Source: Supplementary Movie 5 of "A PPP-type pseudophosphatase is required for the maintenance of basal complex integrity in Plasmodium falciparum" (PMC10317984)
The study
The authors examine PfPPP8, a protein of the basal complex in the malaria parasite Plasmodium falciparum. During its asexual blood stage the parasite forms dozens of daughter cells (merozoites) inside one parent, the schizont, within a red blood cell. The basal complex is a ring-shaped structure, one per forming daughter cell. The authors lower PfPPP8 by withdrawing the drug anhydrotetracycline (ATc) and compare parasites with and without it.

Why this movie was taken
It is an additional replicate of the control condition, with ATc present so that PfPPP8 is made (PfPPP8-smV5Tet; PfBLEB-HaloTag line). Magenta is PfBLEB, a basal complex protein, labelled with a far-red HaloTag ligand. There is one panel, a 3D rendering of live confocal stacks taken every 20 min. The clock at top right appears to run from 20 min to 4 h 40 min in the usable frames. No scale bar is visible and no scale is given.

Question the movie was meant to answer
How do the size, shape and arrangement of the basal complex rings behave over time in a parasite that has PfPPP8?

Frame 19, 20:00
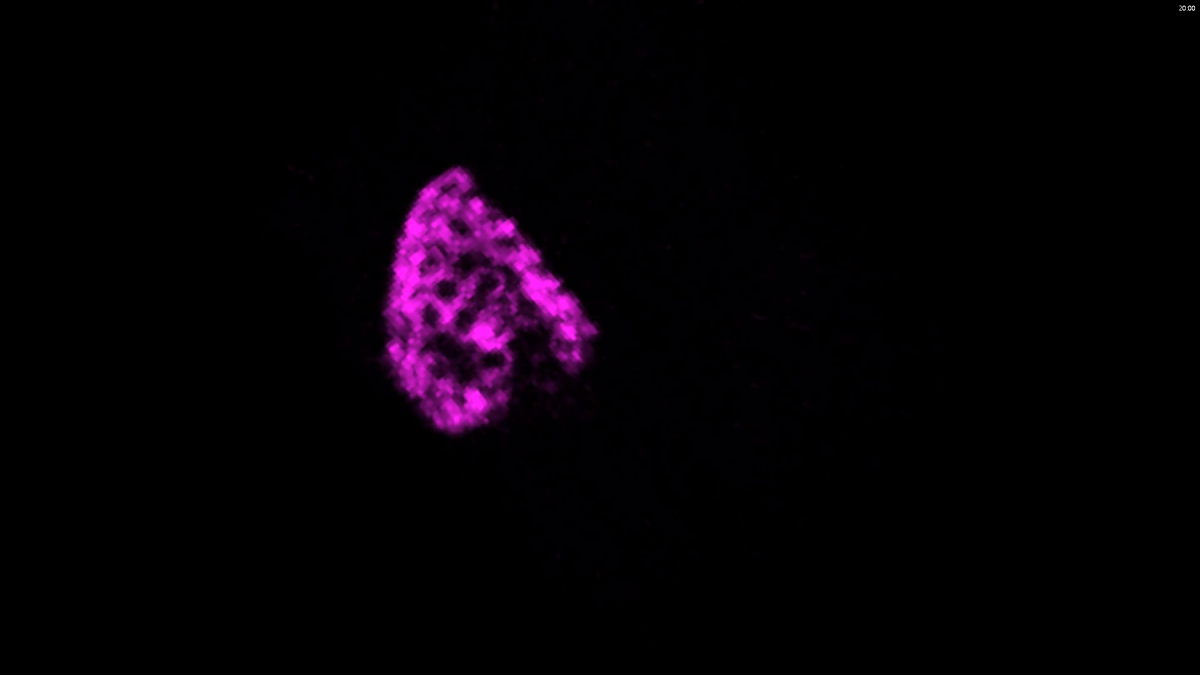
The system is a *Plasmodium falciparum* schizont, a parent parasite inside a red blood cell that is dividing many nuclei's worth of contents into separate daughter merozoites. Each forming daughter has its own basal complex, a protein ring at the leading edge of its growing inner membrane complex, the flattened membrane sacs and scaffold beneath its plasma membrane. From other work, the ring starts at the daughter's apical end about 40 to 42 h after invasion, widens until about 46 h, and contracts in the final hours of segmentation (PMC11175456), which probably helps separate the daughter from the leftover residual body. This control parasite makes PfPPP8, so it provides the reference for how rings keep their size, shape and spacing.

The schizont appears to be already in segmentation, with daughters not yet closed off. PfBLEB outlines many dark-centred rings, so the basal complexes are assembled and open. They are crowded against one another across a shell-like surface, as expected if daughters bud around the schizont's periphery. Where borders touch, the signal merges into a honeycomb, and neighbouring rings cannot always be told apart at this resolution. One flank has little PfBLEB, perhaps because no daughters form there. The clearest rings have similar diameters at the start of the recording and at 20 min, so neither widening nor narrowing shows over this first interval.

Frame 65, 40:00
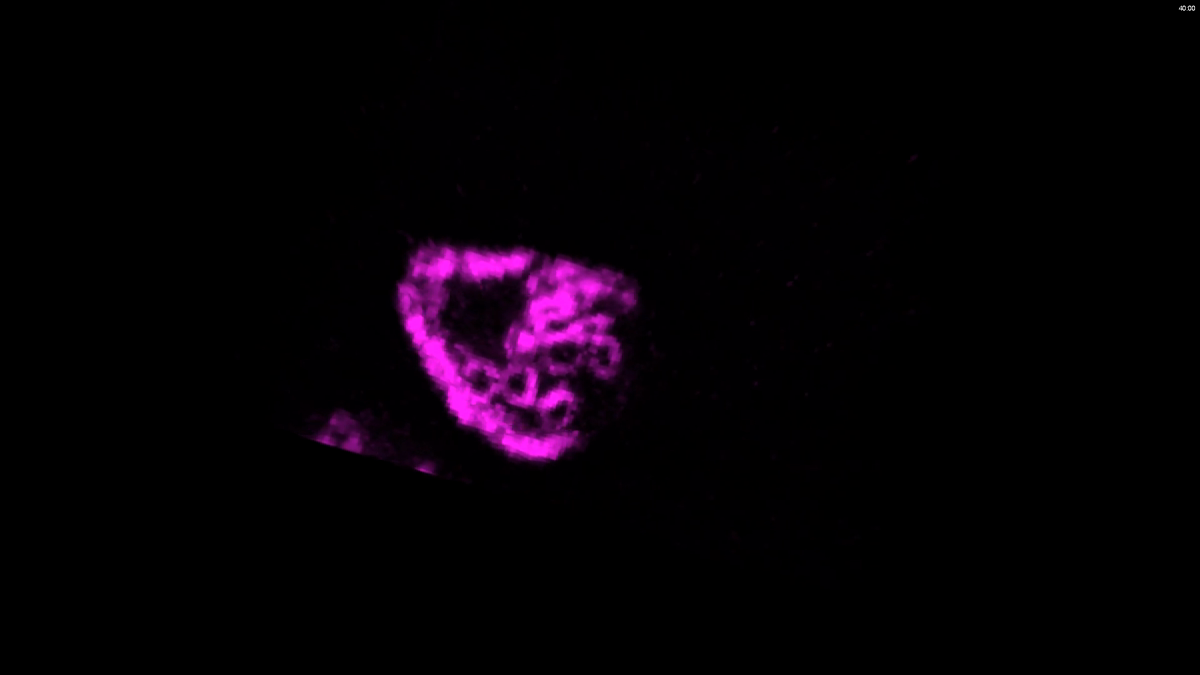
The basal complexes stay open and of roughly similar size over these 20 minutes, so the daughters are still being built rather than pinched off. Several PfBLEB rings can now be followed individually, each a continuous, nearly round band with a dark centre, and none has visibly collapsed to a dot or broken. Their walls touch but the rings keep separate outlines, as expected if each daughter assembles its own complex. I cannot claim widening, because the rendering is being turned and the schizont appears to have been reoriented between time points, so rings are seen at new tilts. Those along the rim are edge-on and merge into a thick band.

A large PfBLEB-free space now lies within the rings. It is probably the interior, perhaps where the food vacuole and future residual body sit, but no marker confirms this. The poorly labelled flank noted earlier may be an opening onto this same space rather than a region without daughters. A second PfBLEB-positive object, cut off by the edge of the imaged volume, is probably part of another schizont.

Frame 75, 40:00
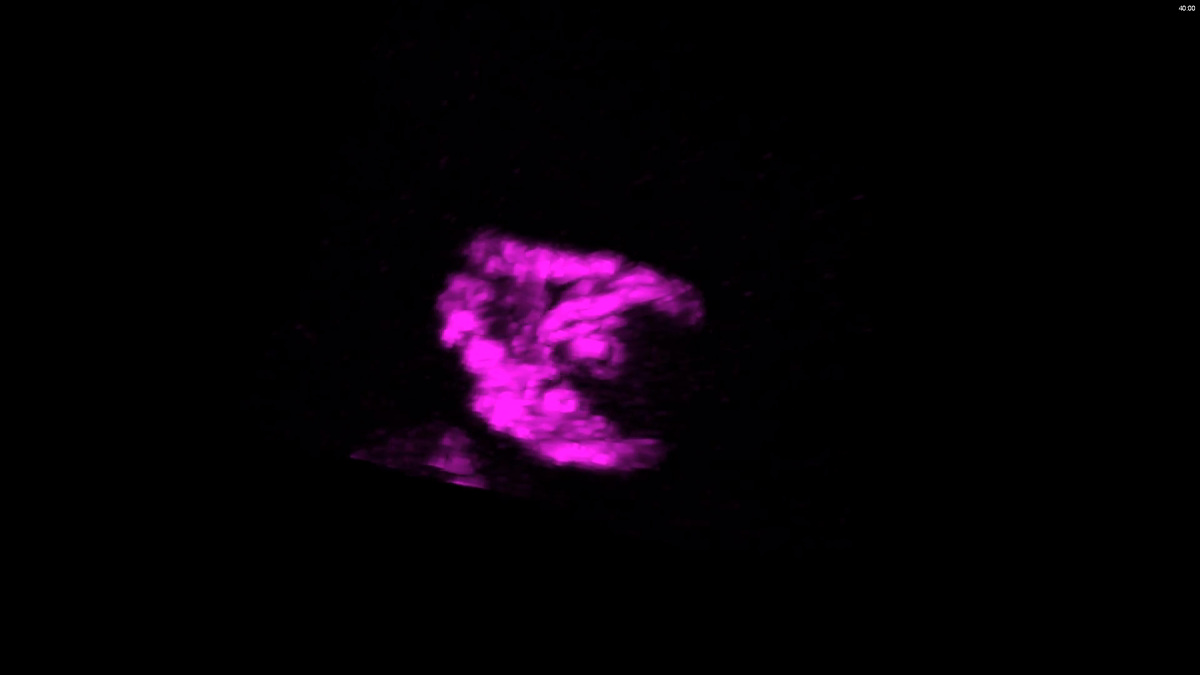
The parasite has not moved on in time: the clock still reads 40:00 and the rendering is only being turned, so nothing here reports ring growth or contraction. What the turn adds is the three-dimensional arrangement. The basal complexes lie in curved layers several rings deep in projection, and those seen obliquely become slanted parallel bands, as expected of flat hoops viewed edge-on. Rings that had dark centres a moment ago now look filled, but this comes from tilt, overlap and probably the poorer resolution along the optical axis, so it is not closure.

The PfBLEB-free space narrows as ring-bearing layers swing across it, which suits a pocket between layers of daughters. A band of PfBLEB now separates it from the poorly labelled flank, which weakens my earlier idea that the two are one continuous space, though projection could create that partition. The flank itself remains open, so daughters may genuinely be sparse there.

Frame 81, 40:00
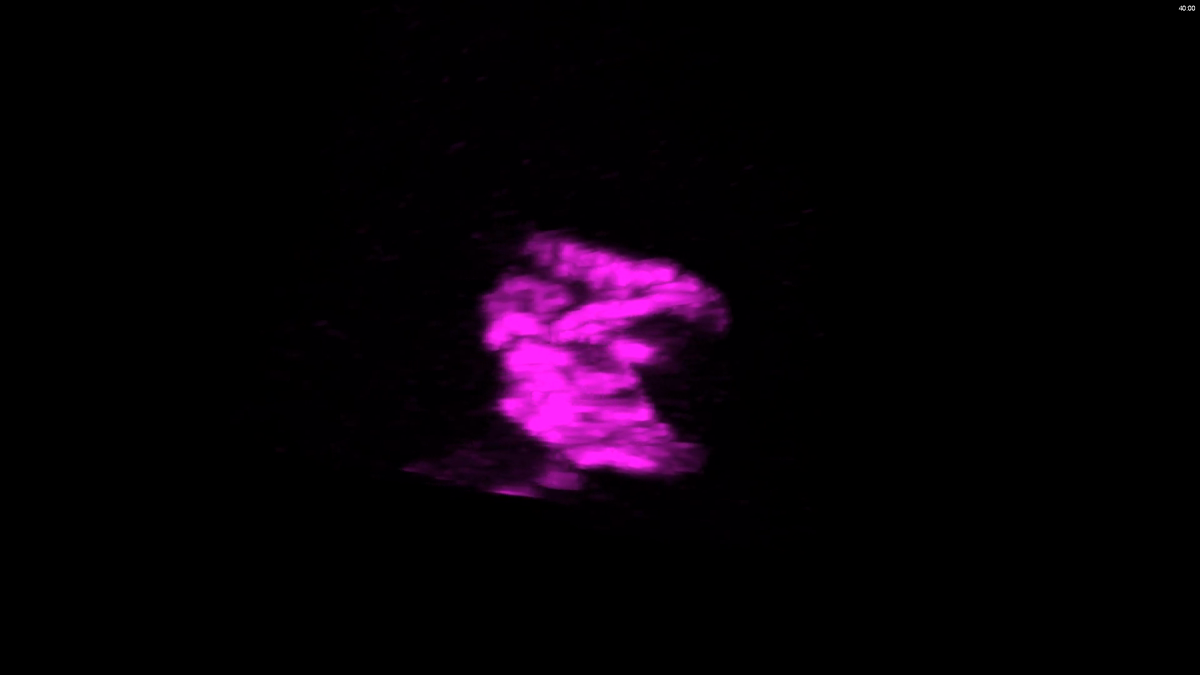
The parasite is still at 40 minutes, so no ring growth or contraction can be read here; the same basal complexes are only being turned further toward edge-on. The turn supports the flat-hoop picture. A ring in the lower layer that still showed a dim centre flattens into a short bar, and its neighbours become stacked, nearly parallel bands. Neighbouring daughters in a layer therefore probably have similarly oriented bases, although blur along the optical axis could exaggerate both the streaking and the alignment.

The PfBLEB-poor flank remains a deep notch between the upper and lower ring layers throughout this turn, which favours a real gap in the arrangement of daughters over a chance of projection. The inner space is now mostly hidden behind overlapping rings, so whether it connects to the notch remains unresolved.

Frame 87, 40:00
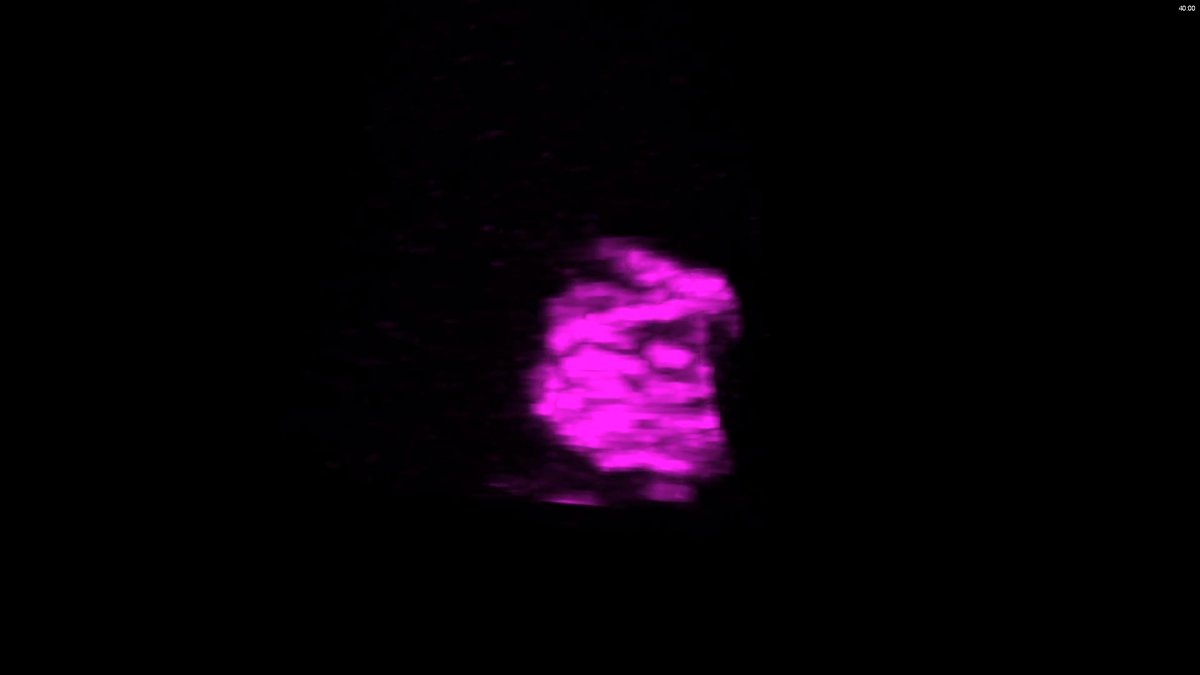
The parasite is still at the 40-minute time point, so this further turn says nothing about ring widening or closure, only about how the daughters are arranged. The PfBLEB-poor flank, so far a deep notch, is now nearly closed by a fainter PfBLEB band joining the upper and lower ring layers. My last note therefore leaned too far toward a broad gap in the daughters: this is more likely a local opening, with basal complexes at another depth swinging across it, though blur along the optical axis could contribute to the band.

Inside the remaining dark pocket, one compact PfBLEB body stays distinct from its neighbours. It seems to be the spot that was already filled and compact beside the PfBLEB-free space in the face-on view, so it is unlikely to be an ordinary ring merely tipped edge-on. A very small basal complex or a local PfBLEB accumulation fits better, and one such body is no evidence that the daughters are closing together. The weak PfBLEB patch below the schizont shifts much more than the adjacent ring layer during the turn, so it lies at a different depth, which suits the idea that it belongs to a separate schizont.

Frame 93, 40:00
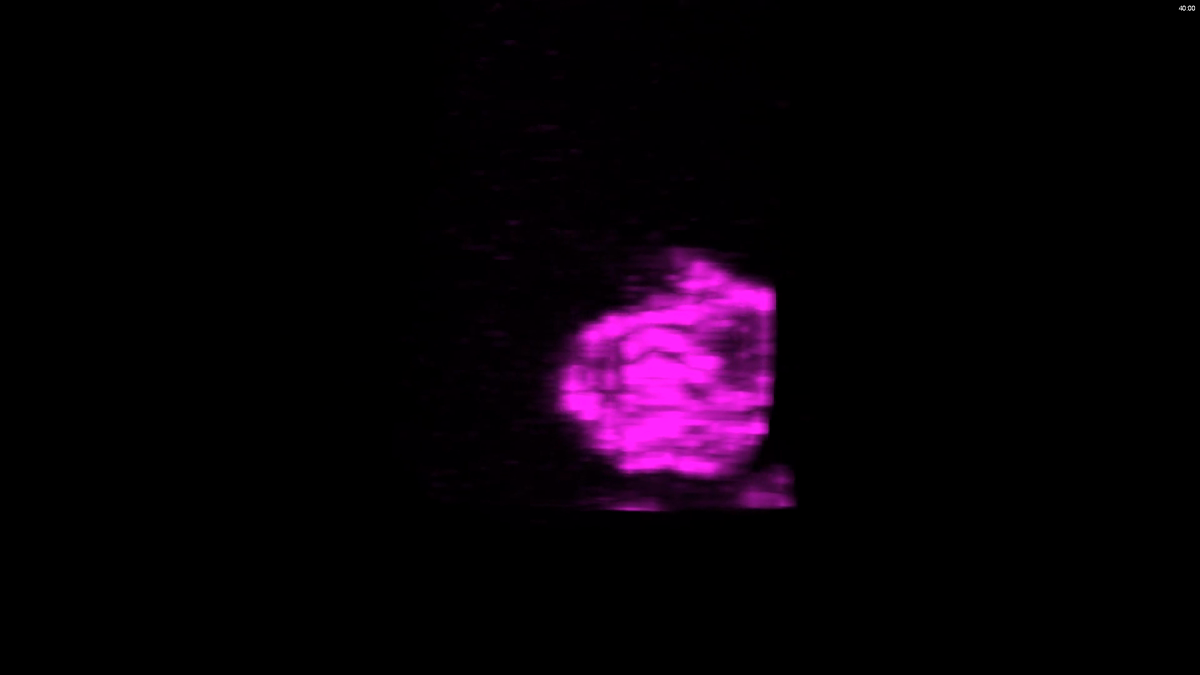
The parasite is still at 40 minutes, so the basal complexes have neither grown nor contracted here; the continued turn only changes how their arrangement is read. The PfBLEB-poor flank now lines up into one nearly straight, sharp edge running through several ring layers, which a rounded schizont would not produce. My earlier notes were probably wrong to read this flank as a gap in the daughters: it is more likely where the imaged volume cuts through the schizont, exposing its PfBLEB-poor interior and leaving any daughters beyond the cut unseen.

The compact PfBLEB body in the dark pocket swings against neighbouring bands and nearly merges with them, so it sits at a different depth, and this is overlap rather than rings fusing. On the opposite, rounded side, small dark gaps appear between PfBLEB bands, perhaps ring centres coming into view. The weak patch below now stands clear of the schizont, further supporting a separate parasite.

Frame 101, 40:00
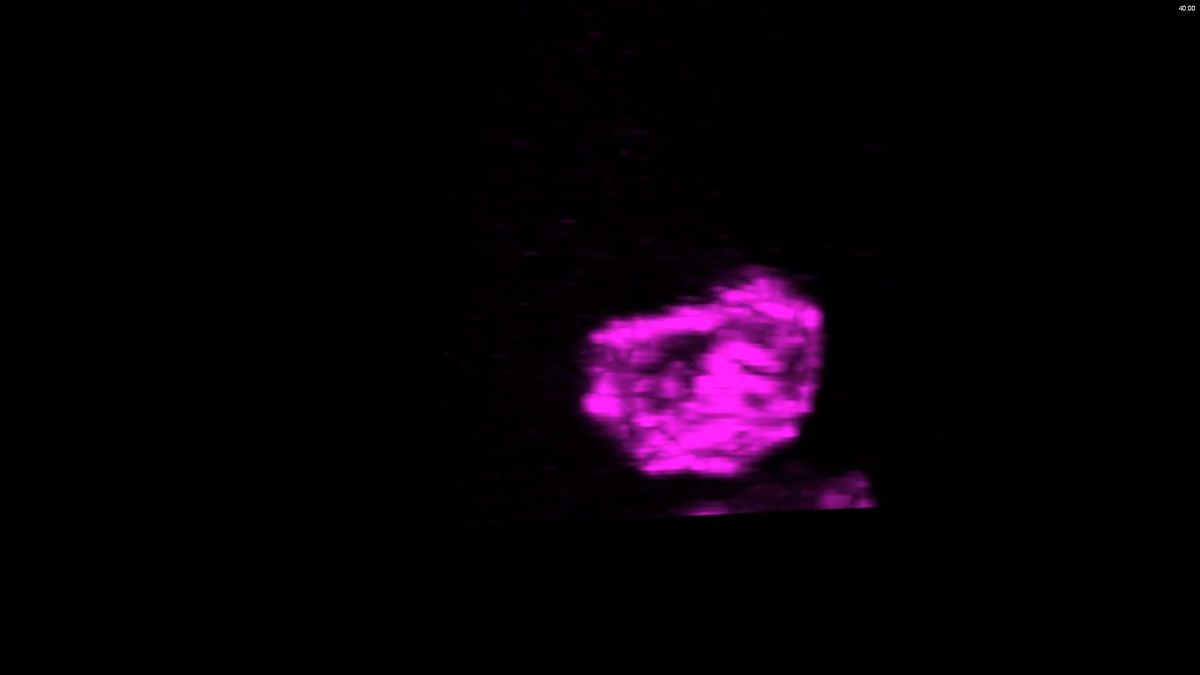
The parasite is still at 40 minutes, so PfBLEB reports no ring widening or closure here; the turn only separates layers of basal complexes that had overlapped. The dense central mass of rings slides sideways relative to the outer layers, so it lies at a different depth. As it moves, a dark space opens beneath a thin, nearly continuous upper layer, probably part of the PfBLEB-poor interior seen before. The daughters thus seem to form a shell around an inner space rather than fill the schizont evenly, though the space could also be a gap between ring layers.

Within the central mass, a small dark hole with a PfBLEB border comes into view, probably an open ring centre, which fits the earlier reading that the filled look came from tilt. The sharp flank now looks slightly bent, as a flat cut seen obliquely could, so truncation at the edge of the imaged volume remains likely but unproven.

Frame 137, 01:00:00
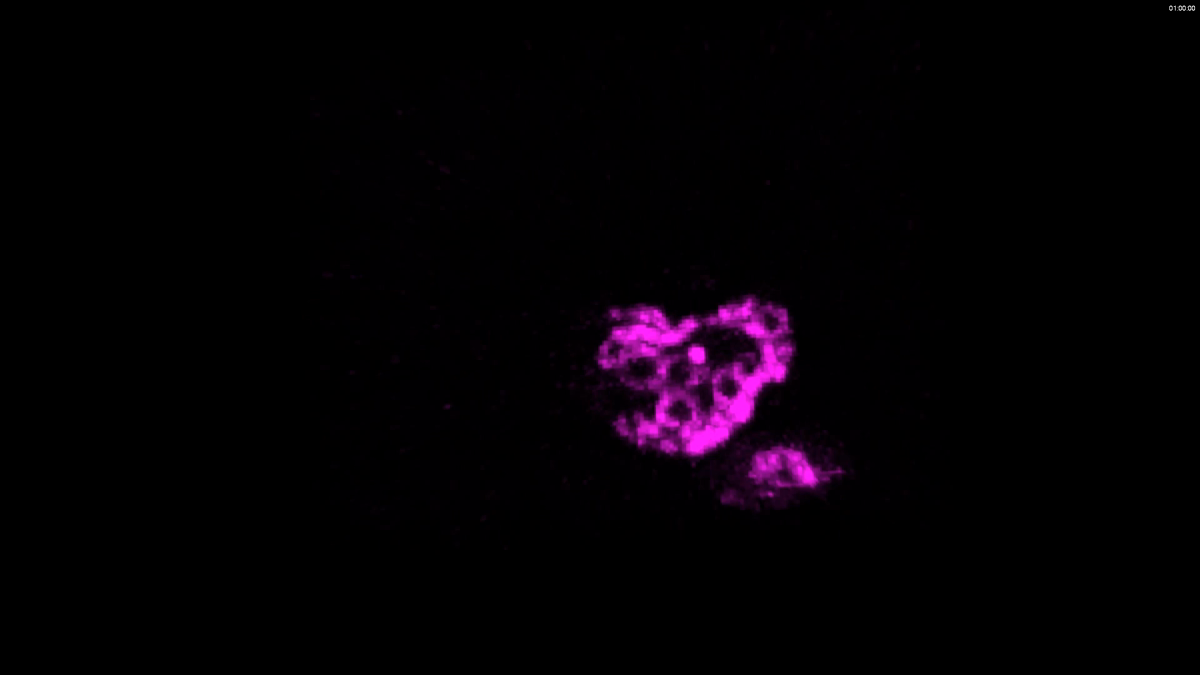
The basal complexes are still open at 1 h, so this control schizont is still segmenting, with no sign of its daughters being pinched off together. Before the clock moved on, the rendering turned through to a face-on view from the opposite side, and rings regained dark centres, confirming that their filled look came from tilt. At 1 h several PfBLEB rings remain closed loops of broadly similar size. Compared with that same viewpoint at 40 minutes, their arrangement has changed: the PfBLEB-free space is smaller, and the outline is notched where it was nearly straight. Daughters may have shifted, or the schizont may have rolled, so I cannot match rings one to one.

One compact PfBLEB body looks filled from both faces of the schizont and probably persists beside the same space at 1 h, which favours a very small ring or a PfBLEB accumulation. The PfBLEB-poor flank also persists. Imaged space continues sideways beyond it, so the volume is not cut there; the straight edge seen during the turn marks a cut in depth, and daughters may lie beyond that face. The neighbouring parasite, now brighter and closer, shows small dark-centred structures, probably because more of it lies in the imaged volume.

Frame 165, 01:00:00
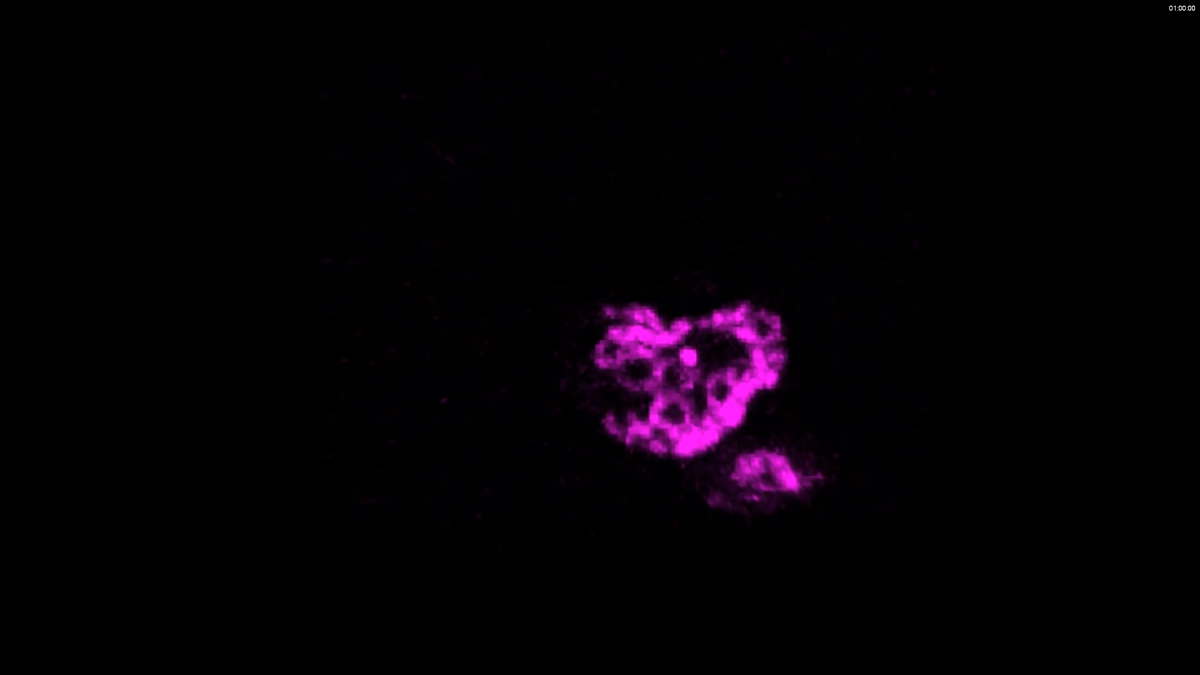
The parasite is still at the 1 h time point and the rendering is only tilted slightly, so PfBLEB reports no widening or contraction of the basal complexes here. The same face-on rings keep their dark centres and continuous walls through the tilt, supporting the reading that these daughters are still open at their bases.

The compact PfBLEB body stays round and filled beside the PfBLEB-free space, while rings nearby stay open. That fits a very small ring below the resolution limit or a PfBLEB accumulation better than a hoop seen edge-on, although so small a tilt is a weak test. The notch in the schizont's outline also persists, so it probably reflects how the ring-bearing daughters are arranged rather than one chance viewing angle. The neighbouring parasite shifts more than the main schizont's rings, again placing it at a different depth and consistent with a separate cell.

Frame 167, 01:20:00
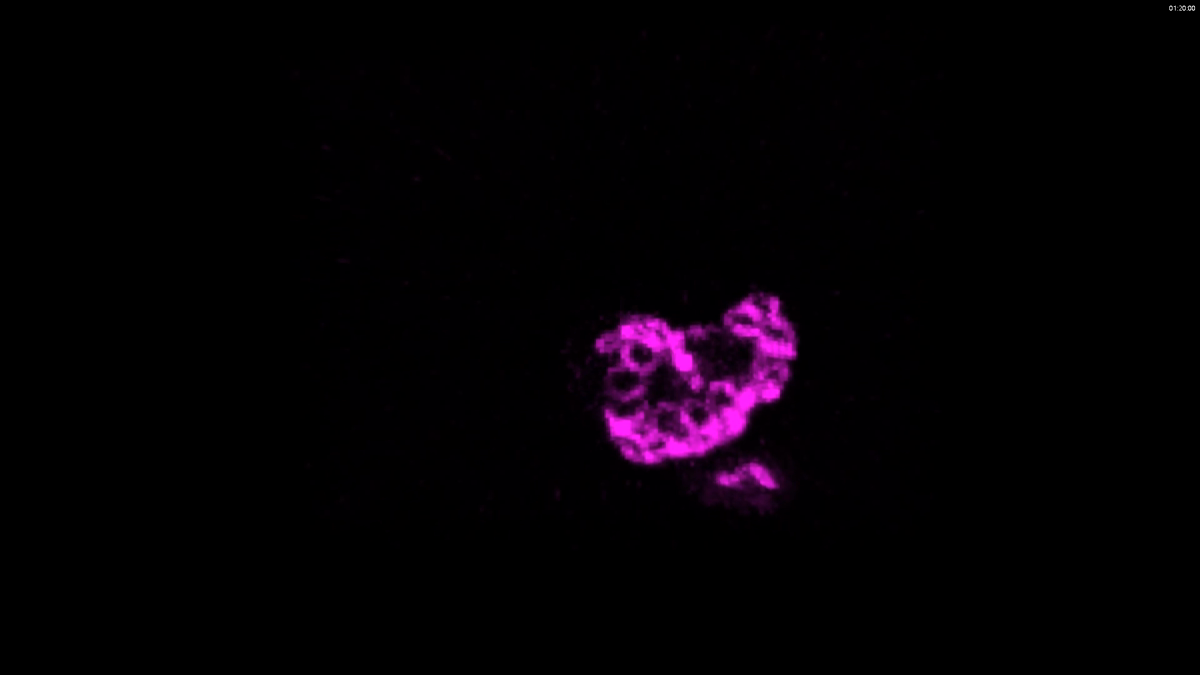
The basal complexes are still open at 1 h 20 min, so the daughters remain unpinched. Several PfBLEB rings, including two clear neighbours on one flank, keep dark centres and diameters broadly like those at 1 h. The main change is in arrangement: ring-bearing layers now border a more open PfBLEB-poor middle, and the outline's notch is wider. This suits daughters lined up around a shared interior, but the schizont may instead have rolled or been cut at another depth. Rings cannot be matched one to one, so slow widening could be missed.

The PfBLEB-poor flank is now partly occupied by open rings, so it was probably not a lasting region without daughters. The compact PfBLEB body now looks elongated and joined to the upper layer, which weakens my reading of an isolated tiny ring or accumulation; a tilted ring or overlap is again plausible. The neighbouring parasite shows only a bent band, probably because a different part of it is in view.

